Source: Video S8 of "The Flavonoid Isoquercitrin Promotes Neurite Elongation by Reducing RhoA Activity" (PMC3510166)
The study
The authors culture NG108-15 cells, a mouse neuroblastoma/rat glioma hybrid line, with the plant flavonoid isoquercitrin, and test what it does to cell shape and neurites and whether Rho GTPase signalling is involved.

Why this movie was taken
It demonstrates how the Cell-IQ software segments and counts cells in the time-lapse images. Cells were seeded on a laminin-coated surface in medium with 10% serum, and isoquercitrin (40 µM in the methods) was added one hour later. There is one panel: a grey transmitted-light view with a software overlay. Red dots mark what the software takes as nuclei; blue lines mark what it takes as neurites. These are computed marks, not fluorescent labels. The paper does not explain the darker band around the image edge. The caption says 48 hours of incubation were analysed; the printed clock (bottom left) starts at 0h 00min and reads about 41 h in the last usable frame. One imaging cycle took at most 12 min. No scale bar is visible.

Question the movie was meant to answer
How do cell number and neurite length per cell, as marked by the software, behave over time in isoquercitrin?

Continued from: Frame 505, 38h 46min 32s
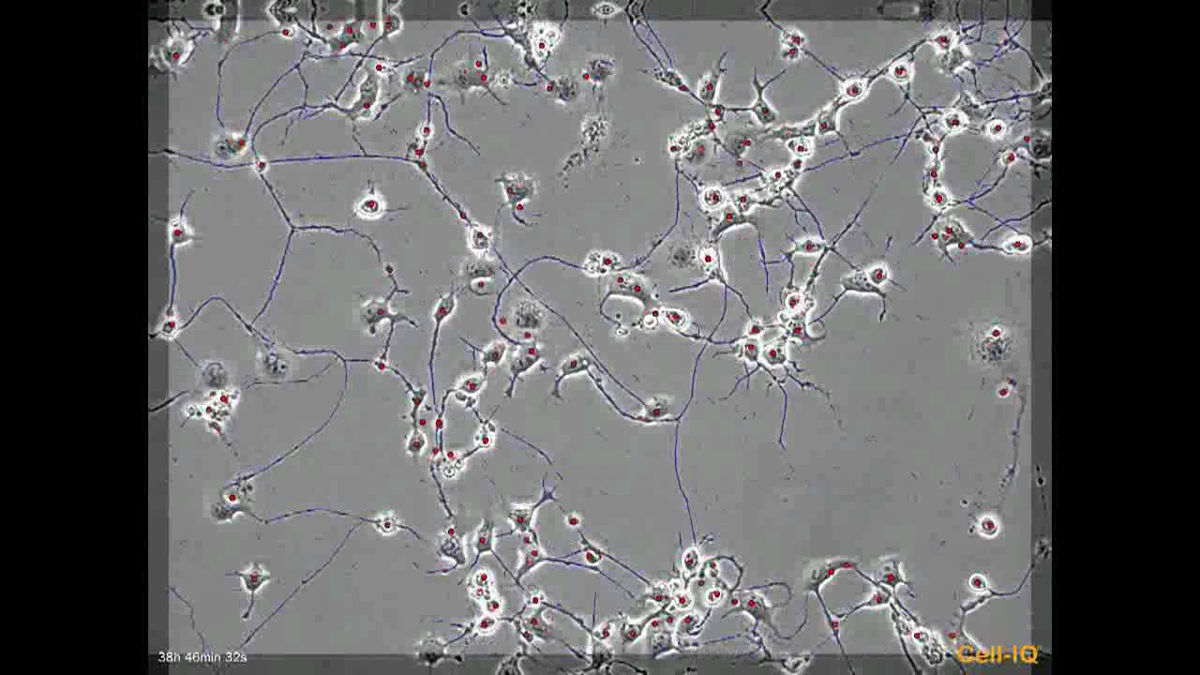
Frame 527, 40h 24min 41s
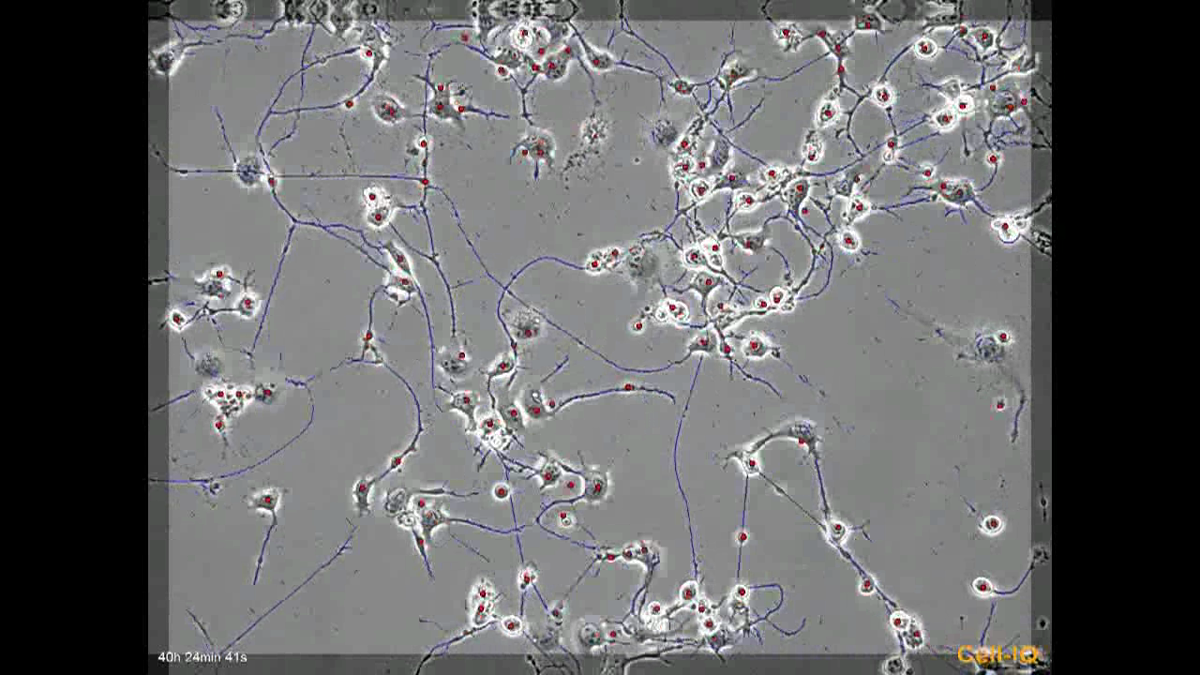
The cells lengthen neurites in two ways now. In the lower right, two linked cells climb steadily into open ground, drawing out processes that still reach the cells below, so towing continues. The broad, flat right-hand cell instead extends a long process between about 39.3 and 39.6 h while its body barely shifts. This favours true outgrowth, probably actin-driven advance with microtubule filling; much of this faint process goes unmarked, so measured length can also be too low.

The right-hand rows converge and are bridged again by about 40.1 h, probably through crawling and cell–cell adhesion. Below the central cable, a body-to-network link parts after 39.9 h, leaving a free-ended process whose swelling carries a nuclear mark.

Near the left-centre, a round cell becomes a touching pair by 40.1 h, but the second body apparently approached from the neighbouring fibre, favouring contact over division. A lower-left cell leaves the field by 39.3 h, its long fibre staying behind: departure again lowers the count without death.

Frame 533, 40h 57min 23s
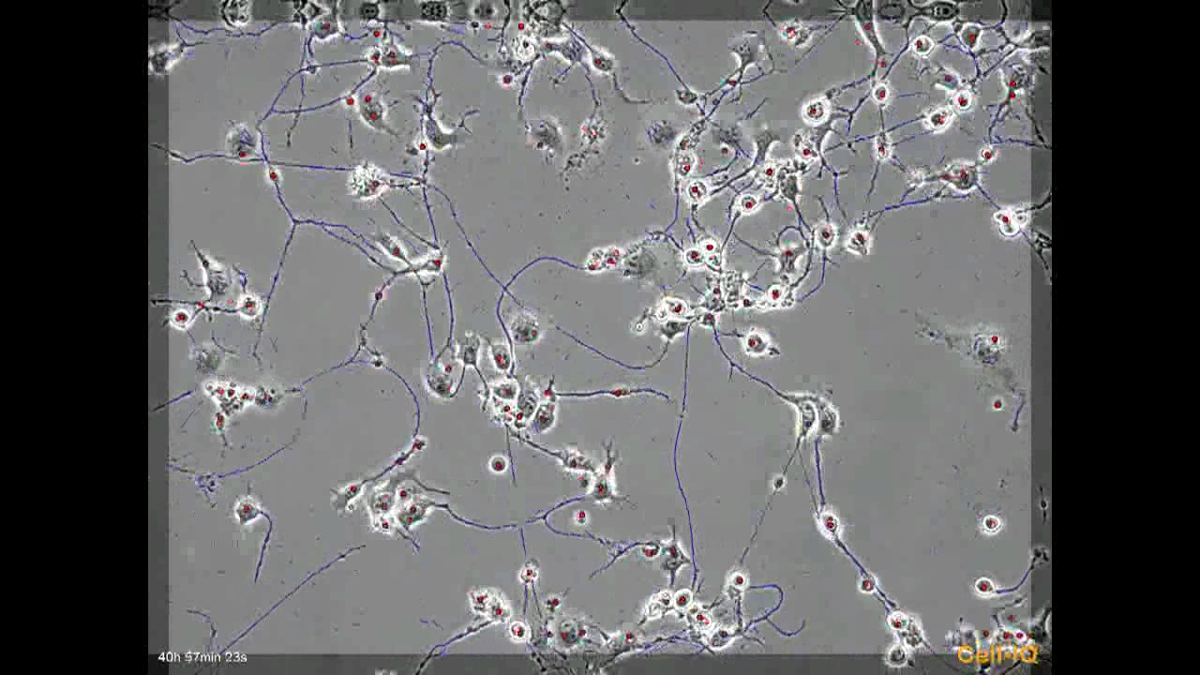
The cells end the movie still trading towed processes for new contacts. In the lower right, the two linked climbing cells draw together by 40.7 h, and a branch hanging from the right-hand network reaches them by 41.0 h, forming a new bridge, probably through continued crawling and branch extension. The long process trailing from one of them lengthens mainly below its swelling, which keeps its distance from the moving body while the lower end stays near its attachment. This suggests the added length comes from stretching or addition in the distal shaft. The swelling is marked as a nucleus, as both bodies are, so this pair is overcounted.

In the upper left, the touching pair becomes one compact, knobbly body, again weakening division.

A marked cluster at the lower-right edge is too sudden for division. Cells were already at that edge at 40.4–40.7 h, so these are most likely arrivals.

The culture therefore remains motile, though less so than around 20–27 h, and neurite-bearing at 41 h. Without an untreated control in this movie, and with these marking errors, neither trend can be assigned to isoquercitrin or to reduced RhoA activity.

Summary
NG108-15 cells grip laminin, extend neurites, and use the same adhesions and contractile machinery to crawl and pull on neighbours. At 0 h they were sparse, mostly rounded and nearly neurite-free. Most flattened and sprouted within about 1 h, and by 5.5 h many carried long, branched neurites joined into a loose network. From about 8 h migration dominated: bodies moved away from anchored processes and drew them into long fibres, while other processes shortened, broke or stayed behind without a body. Cells repeatedly packed into rows, rings and cables and reopened them within hours (central ring 21–22 h, right-hand cable 26.8–27.6 h), which suggests weak cell–cell adhesion under actomyosin tension. A few divisions were visible, most clearly at 22.4–23.2 h and 30.3–31.4 h, so cycling continued alongside neurite growth. Rearrangement slowed gradually after about 28 h, and a granular, probably degenerating cell was left on the laminin from 36 h. At 41 h the culture remained motile and neurite-bearing. The movie shows no molecules; Rac/Cdc42-driven protrusion balanced by RhoA–ROCK contraction is inferred from other neuronal lines.

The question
Partly. Nuclear marks rise about threefold by 5.5 h, to roughly 80, then more slowly to about 105 at 10–14 h and a peak near 155 at 28–30 h, and slip to about 140 by 41 h. Clump spreading and arrivals explain part of the early rise, and departures lower later counts. Marked neurite length per nuclear mark starts near zero and is already near its maximum by about 1.5–2 h. It holds that level until about 14 h, while length and marks grow together, then falls by roughly a third by 26–30 h: total marked length has levelled off from about 10 h while marks keep rising. A slight later recovery is uncertain. No values are printed. Marked swellings, marks beside debris, missed bodies and body-less fibres bias both measures, and marks that flicker within one image are a display effect. This movie has no untreated control. In the paper's separate untreated movie (Video S2) cells keep mostly short processes and cover about seven times their starting area by 46 h, against about three and a half times in a sibling isoquercitrin movie (Video S3). That fits longer neurites and less growth with the drug, but each is one field. The clock here stops before 48 h.

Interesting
Migrating bodies lengthen neurites by towing (clearest at 14–16 h and 37.4–38.5 h), and some processes then remain without a body. Axons pulled experimentally also elongate, and sometimes thin and break (PMC4532915). Long neurites may therefore need contraction as well as protrusion. I am confident of the movement, less so of the mechanism. Blocking ROCK or myosin II while tracking tips, bodies and labelled microtubules would separate towing from tip growth; a membrane reporter would show whether stranded processes are severed.

The culture slows late: cell-bearing patches unchanged between successive images rise from about 2% at 20–27 h to about 14% after 37 h. A smaller late rise appears in the sibling isoquercitrin movie but not in the untreated one. Differentiation, toxicity or ageing could each explain it, so my confidence in any drug link is low. Replicate fields with single-cell tracking and a viability dye would decide.

A round cell divided and its daughters became spindles within about half an hour (30.9–31.4 h), so newly divided cells can polarise at once. I am fairly sure of this single case, though the mother's earlier shape could not be traced. FUCCI reporters with lineage tracking, with and without isoquercitrin, would show whether neurite-bearing cells cycle less.

